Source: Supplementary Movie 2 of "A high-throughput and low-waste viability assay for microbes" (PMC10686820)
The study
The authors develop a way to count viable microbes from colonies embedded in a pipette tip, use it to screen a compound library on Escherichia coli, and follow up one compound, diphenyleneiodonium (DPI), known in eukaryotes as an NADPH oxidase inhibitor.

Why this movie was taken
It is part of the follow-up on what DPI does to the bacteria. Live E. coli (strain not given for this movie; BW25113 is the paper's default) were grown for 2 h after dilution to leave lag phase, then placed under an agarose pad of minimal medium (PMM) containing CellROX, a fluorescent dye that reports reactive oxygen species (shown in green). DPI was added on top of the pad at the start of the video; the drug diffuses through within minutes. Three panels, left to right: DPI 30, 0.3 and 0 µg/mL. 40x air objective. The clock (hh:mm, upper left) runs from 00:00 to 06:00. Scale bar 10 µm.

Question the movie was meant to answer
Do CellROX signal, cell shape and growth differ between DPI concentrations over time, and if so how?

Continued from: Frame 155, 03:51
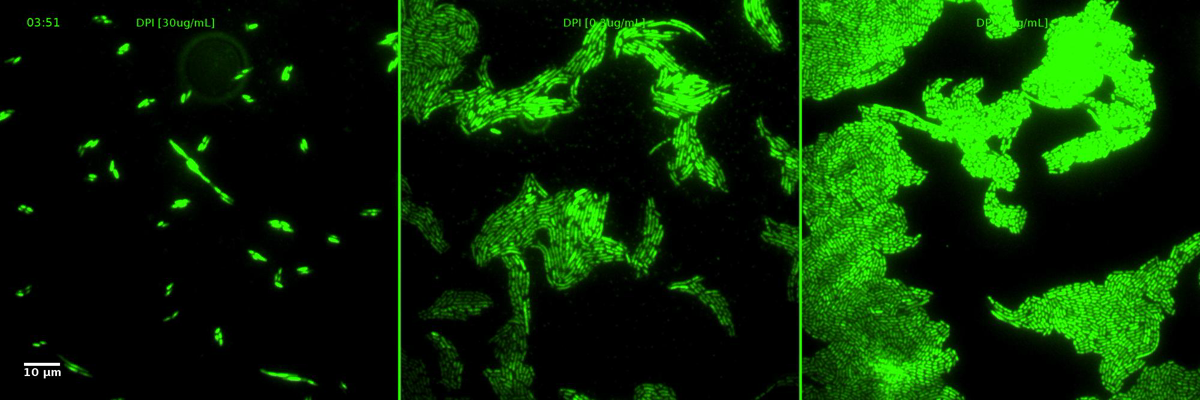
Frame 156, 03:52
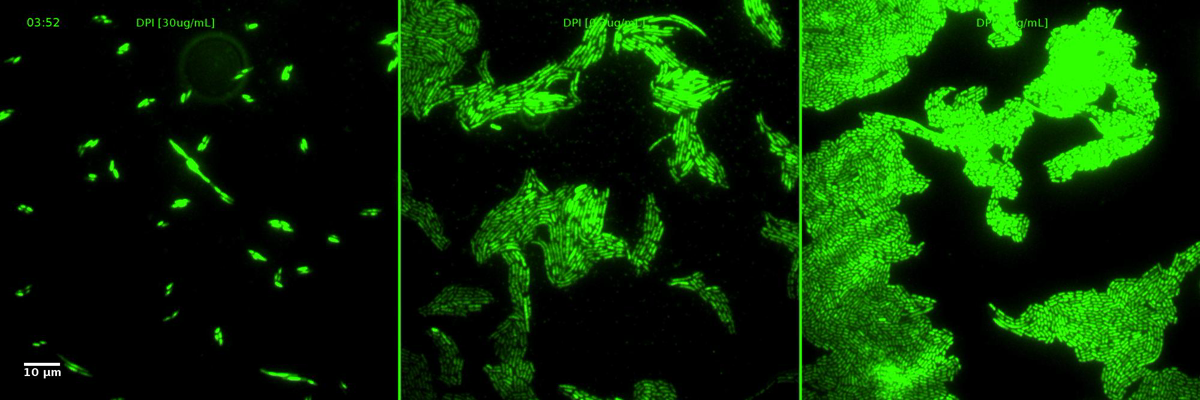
The bacteria show no resolvable growth, division or change of CellROX state at any dose in this minute. The untreated colonies shift together with their cells in the same arrangement, so this is stage drift, and at 30 µg/mL no further cell brightens.

The close-up does qualify my statement that untreated rods stay short. Most do, but a few long, smooth forms with no visible gaps lie among them: one curves along the edge of the saturated colony where it meets its neighbour, and another borders the arm reaching toward the left-hand sheet. They are probably filaments that kept elongating without dividing, though glare could hide septa between end-to-end cells. Occasional filaments therefore need not come from DPI; what may mark 0.3 µg/mL is that elongation is common there.

The saturated colony's gap has nearly, not fully, closed, and a dim form persists in the remaining pocket. It has not taken on its neighbours' strong signal, so it may be a damaged or dead cell, or simply out of focus.

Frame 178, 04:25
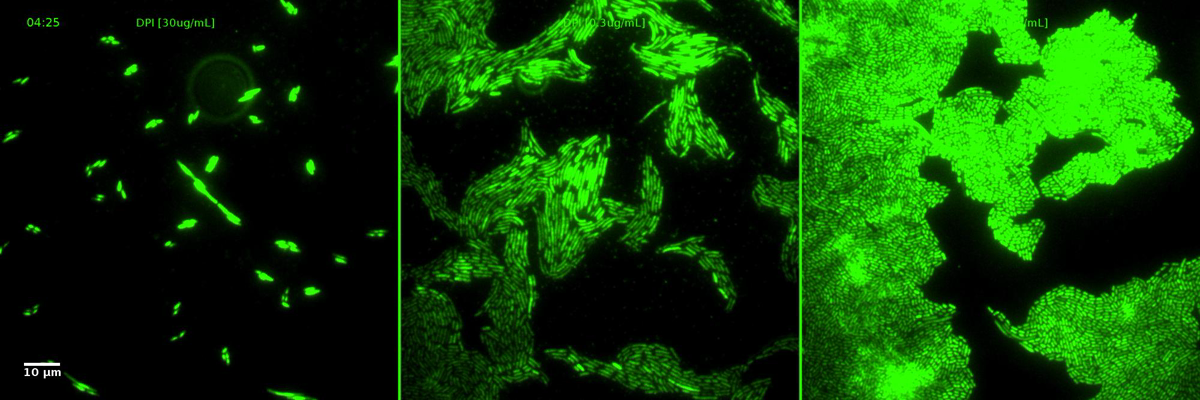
Untreated bacteria are still doubling but running out of surface. The arm of the saturated colony presses against the left-hand sheet until only a seam remains, its small pocket fills, and the bay beside it narrows to a near-enclosed gap. Bright patches now appear elsewhere inside the left-hand sheet, mainly from about 04:15, well away from its edges. That is where compression should be greatest, so cells buckling into a second layer is now more likely than a local ROS rise.

At 0.3 µg/mL the triangular cluster pushes upward as its files lengthen, and the bright rods at the tip of the upper-left cluster bow, probably bent by cells growing behind them. Dim cells increasingly stand out between bright ones in the triangular cluster, which suggests diverging dye loads between neighbours, though sharper focus could contribute. The isolated rod stays stalled.

At 30 µg/mL the first filament keeps its length and the short cells do not multiply. Some look slightly brighter, but arrest has now lasted more than four hours; that does not by itself show death.

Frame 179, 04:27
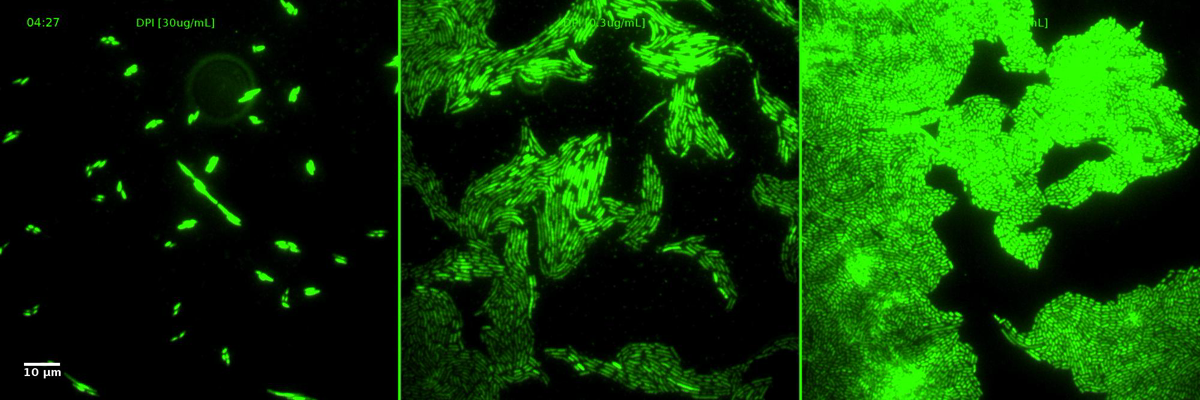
The bacteria do not visibly grow, divide or change CellROX state at any dose over these two minutes. The untreated colonies shift together with their packing intact, so this is stage drift. Some untreated rods look more separate and the sheet's texture changes, which probably reflects a slight focus change rather than falling oxidation. At 30 µg/mL the same cells remain lit.

The close-up corrects my last note: the saturated colony is not fully packed. Two narrow, smooth-sided dark slots persist inside it, roughly a cell wide and up to about 5 µm long, and long smooth forms run beside or out of at least one. They may be dim or dead filaments, or spaces that a stiff filament holds open against its short neighbours. The signal cannot separate these, because glow from surrounding cells would fill a true void too.

A thin seam still separates the colony's arm from the neighbouring cells, so the bay is not yet sealed.

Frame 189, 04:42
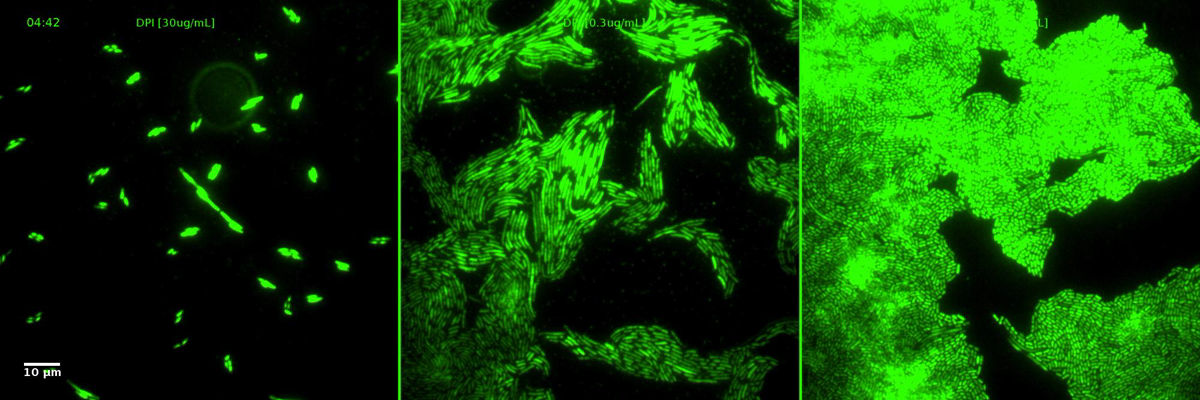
At 0.3 µg/mL the bacteria still elongate and divide, and the force of growth is reshaping their clusters. A slender rod beside the small wedge-shaped cluster straightens but lengthens only slightly, to nearly 10 µm, while the wedge splays into diverging arms and the arched group extends its tip. The lower-left files press into the spaces between them, and a blurred brighter patch appears there from about 04:31 and persists. This may be the first buckling into a second layer at this dose, as in the untreated sheets, though a local focus change is not excluded. So 0.3 µg/mL alters the way cells pack more clearly than it stops growth.

Untreated colonies keep closing the remaining space: the arm joins the left-hand sheet more fully, and both enclosed gaps shrink.

At 30 µg/mL no cell visibly lengthens, divides or newly brightens. With most visible cells already lit, steady CellROX cannot tell ongoing oxidation from retained dye.

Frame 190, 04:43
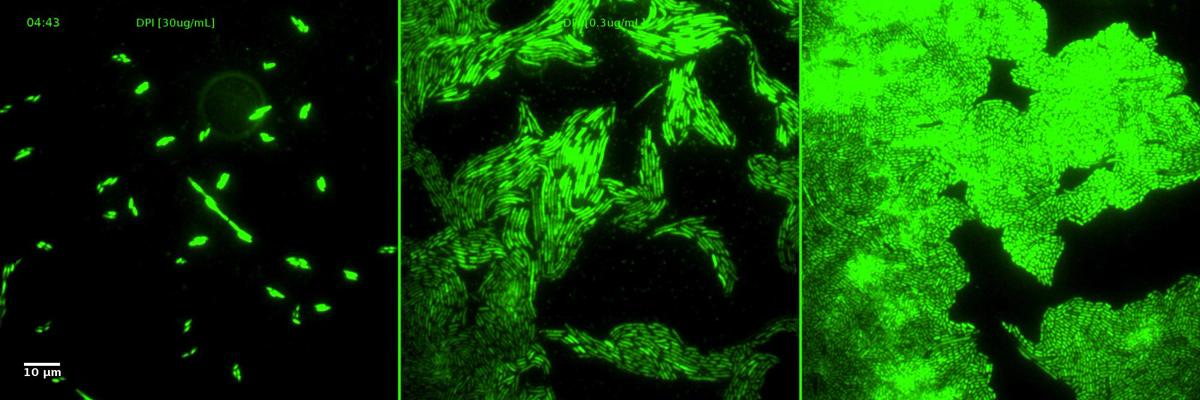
The bacteria show no resolvable growth, division or change of CellROX state at any dose in this minute. At 30 µg/mL and in the untreated field, all cells shift together with their arrangement intact, so this is stage drift. The elongated bright form now at the edge at 30 µg/mL was carried into view and is not a newly lit cell.

The close-up does extend the case for a second layer among untreated cells. The lower-right colony, dim and mostly resolved into single rods, has a hazy bright patch well inside its free margin that moves with its cells. Overlapping cells there would raise the signal and blur their outlines without extra oxidation, though local focus or dye load could contribute. Rods at the margin stay distinct, as expected where cells can still spread outward. Smooth, longer forms at the base of this colony's narrow tail again show that occasional elongation does not require DPI.

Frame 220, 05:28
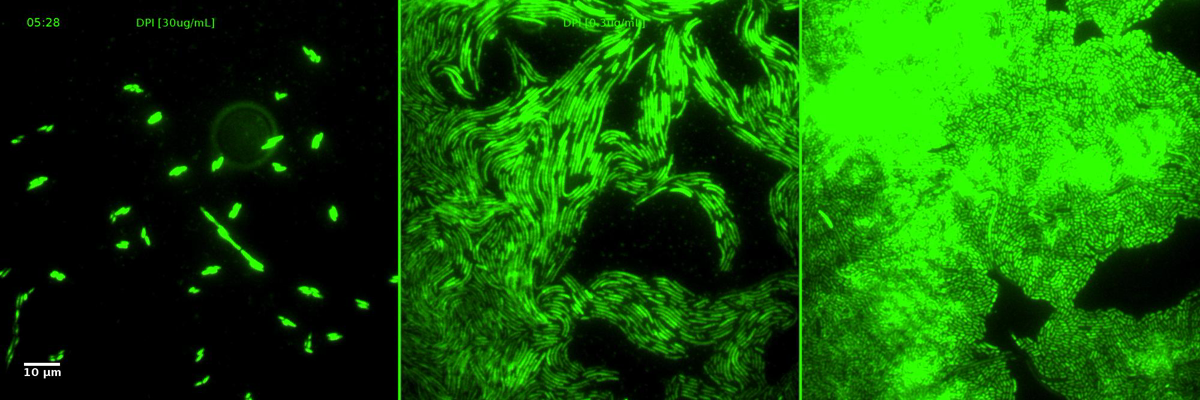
At 0.3 µg/mL the bacteria are still elongating strongly, and their long shape now governs how the population packs. The slender rod beside the upper wedge grows by roughly a third, to about 13 µm by 05:07, just as the tip of the triangular cluster reaches it. Shallow dips in its signal from about 05:00 deepen into a narrow waist near one end by 05:10, so it is probably dividing off a short cell of about 3 µm while the rest stays long. Division is therefore delayed relative to elongation rather than blocked. The wedge and the upright group below it join by about 05:13. To the left, confined files bend into waves and swirls, as expected when long, flexible rods lengthen with nowhere to go.

Untreated short rods instead fill space as a fine mosaic: the upper enclosed gap closes by about 05:06, and the bay shrinks to a pocket as the lower-right colony meets the sheet. Bright patches broaden in the crowded lower sheet, consistent with spreading second layers, although focus may contribute.

At 30 µg/mL the short rods do not multiply and the first filament keeps its length; the filament entering at the edge was carried in by drift.

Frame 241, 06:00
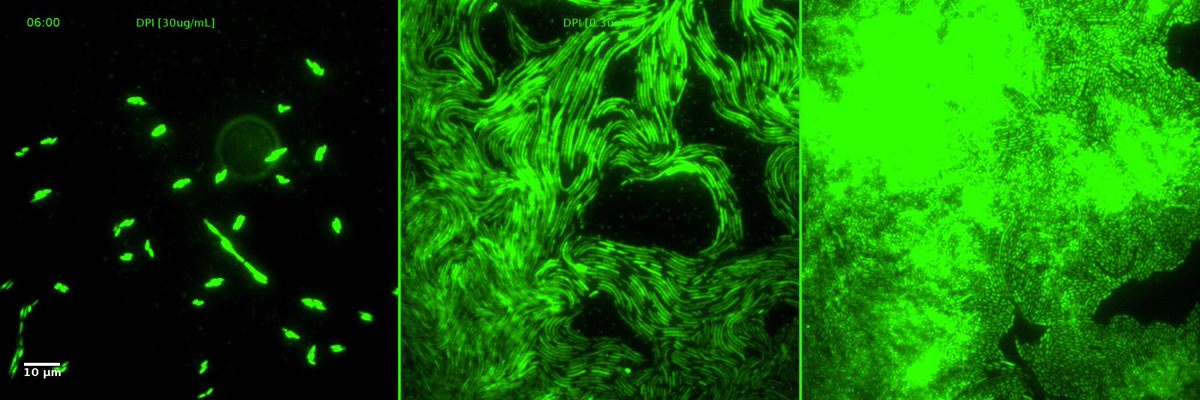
At 0.3 µg/mL the bacteria keep elongating even as free surface runs out, so any block on growth is partial at most. The arched arm lengthens downward while the swirling band below pushes up; they meet at about 05:50 and enclose the cell-free space. The arm's inner bend brightens and broadens steadily through the whole interval, beginning before the arm touches anything below. Being pinned at both ends cannot have started it: a few already bright cells elongating there, or cells squeezed into overlap on the inside of the curve, fit better. The confined lower-left files lose their outlines in a brighter haze, which strengthens the case for second layers at this dose, though focus may contribute.

Untreated short rods close most of the remaining upper-right gaps, and the pocket narrows to a slit as bright areas spread.

At 30 µg/mL the short rods and filament neither grow nor multiply. After six hours all doses contain bright cells, so CellROX brightness alone does not rank them. Growth and shape do: arrest, long aligned rods, and short-cell sheets. Whether the arrested cells are dead would need a regrowth test.

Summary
*E. coli* oxidises the CellROX dye through its own redox chemistry, mainly superoxide in bacteria (PMC5359317), so the signal reflects superoxide production and removal plus dye entry, efflux and retention on DNA. At 00:00 all three populations are mostly dim short rods and pairs, with a pre-existing chain of cells at 30 µg/mL.

By 00:45 all have brightened. At 30 µg/mL cells grow for about 20 minutes, gain roughly a fifth in area, then stop. Their signal peaks near 00:35 and fades until about 01:18. They then turn bright one at a time, mostly by about 03:10, and stay isolated and lit to 06:00. At 0.3 µg/mL cells at first grow as fast as untreated ones, doubling in roughly 40 to 45 minutes, but from about 02:33 many rods lengthen. By 04:25 they form aligned files and by 06:00 long, flexible, swirling bundles. Untreated cells keep dividing as short rods, merge into sheets between 03:28 and 04:25, and nearly fill the field by 06:00, with broad bright areas where layers probably overlap.

DPI therefore probably blocks flavoenzymes strongly at the high dose, stopping growth once it has crossed the pad, and at the low dose slows division more than elongation.

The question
Partly. Growth and shape clearly differ with dose: arrest at 30 µg/mL, growth with marked elongation at 0.3, and short-rod sheets at 0 (compare 03:10, 04:25 and 06:00). CellROX timing also differs: only 30 µg/mL shows a rise, a fall and a second rise. By 00:48 its cells are dimming while the others brighten; at 02:01 about two-fifths are strongly lit beside faint neighbours, while growing groups at the other doses are already bright; by 04:25 nearly all visible 30 µg/mL cells are lit. The movie does not show that DPI raises ROS, because untreated cells become as bright or brighter, with saturation and probable overlap. Nor does it show whether arrested cells are dead. One field per dose limits generality.

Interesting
1. Arrested cells brighten late and individually: at 02:01 part of the 30 µg/mL chain is lit, and its other end only from about 02:45. Each compartment may fail separately, by oxidative burst or dye flooding. The pattern is certain, the cause is not. Test with a superoxide-responsive *soxS* reporter and a peroxide sensor, alongside membrane-potential and propidium iodide dyes.

2. Low-dose elongation becomes more marked over hours, although some long rods still divide. A slow loss of some flavoenzyme-dependent supply, or SOS inhibition of division, could explain it. Elongation is fairly sure, the mechanism a guess. Test with membrane and FtsZ labels, a *sulA* reporter and a *sulA* deletion.

3. Untreated colonies differ as units: at 03:10 one saturates while the large lower-left colony is dimmer, yet both grow. Dye load or redox state may be inherited, or conditions local. I am moderately sure of the difference, since overlap exaggerates it. Test by lineage tracking in a mother machine with a ratiometric sensor.

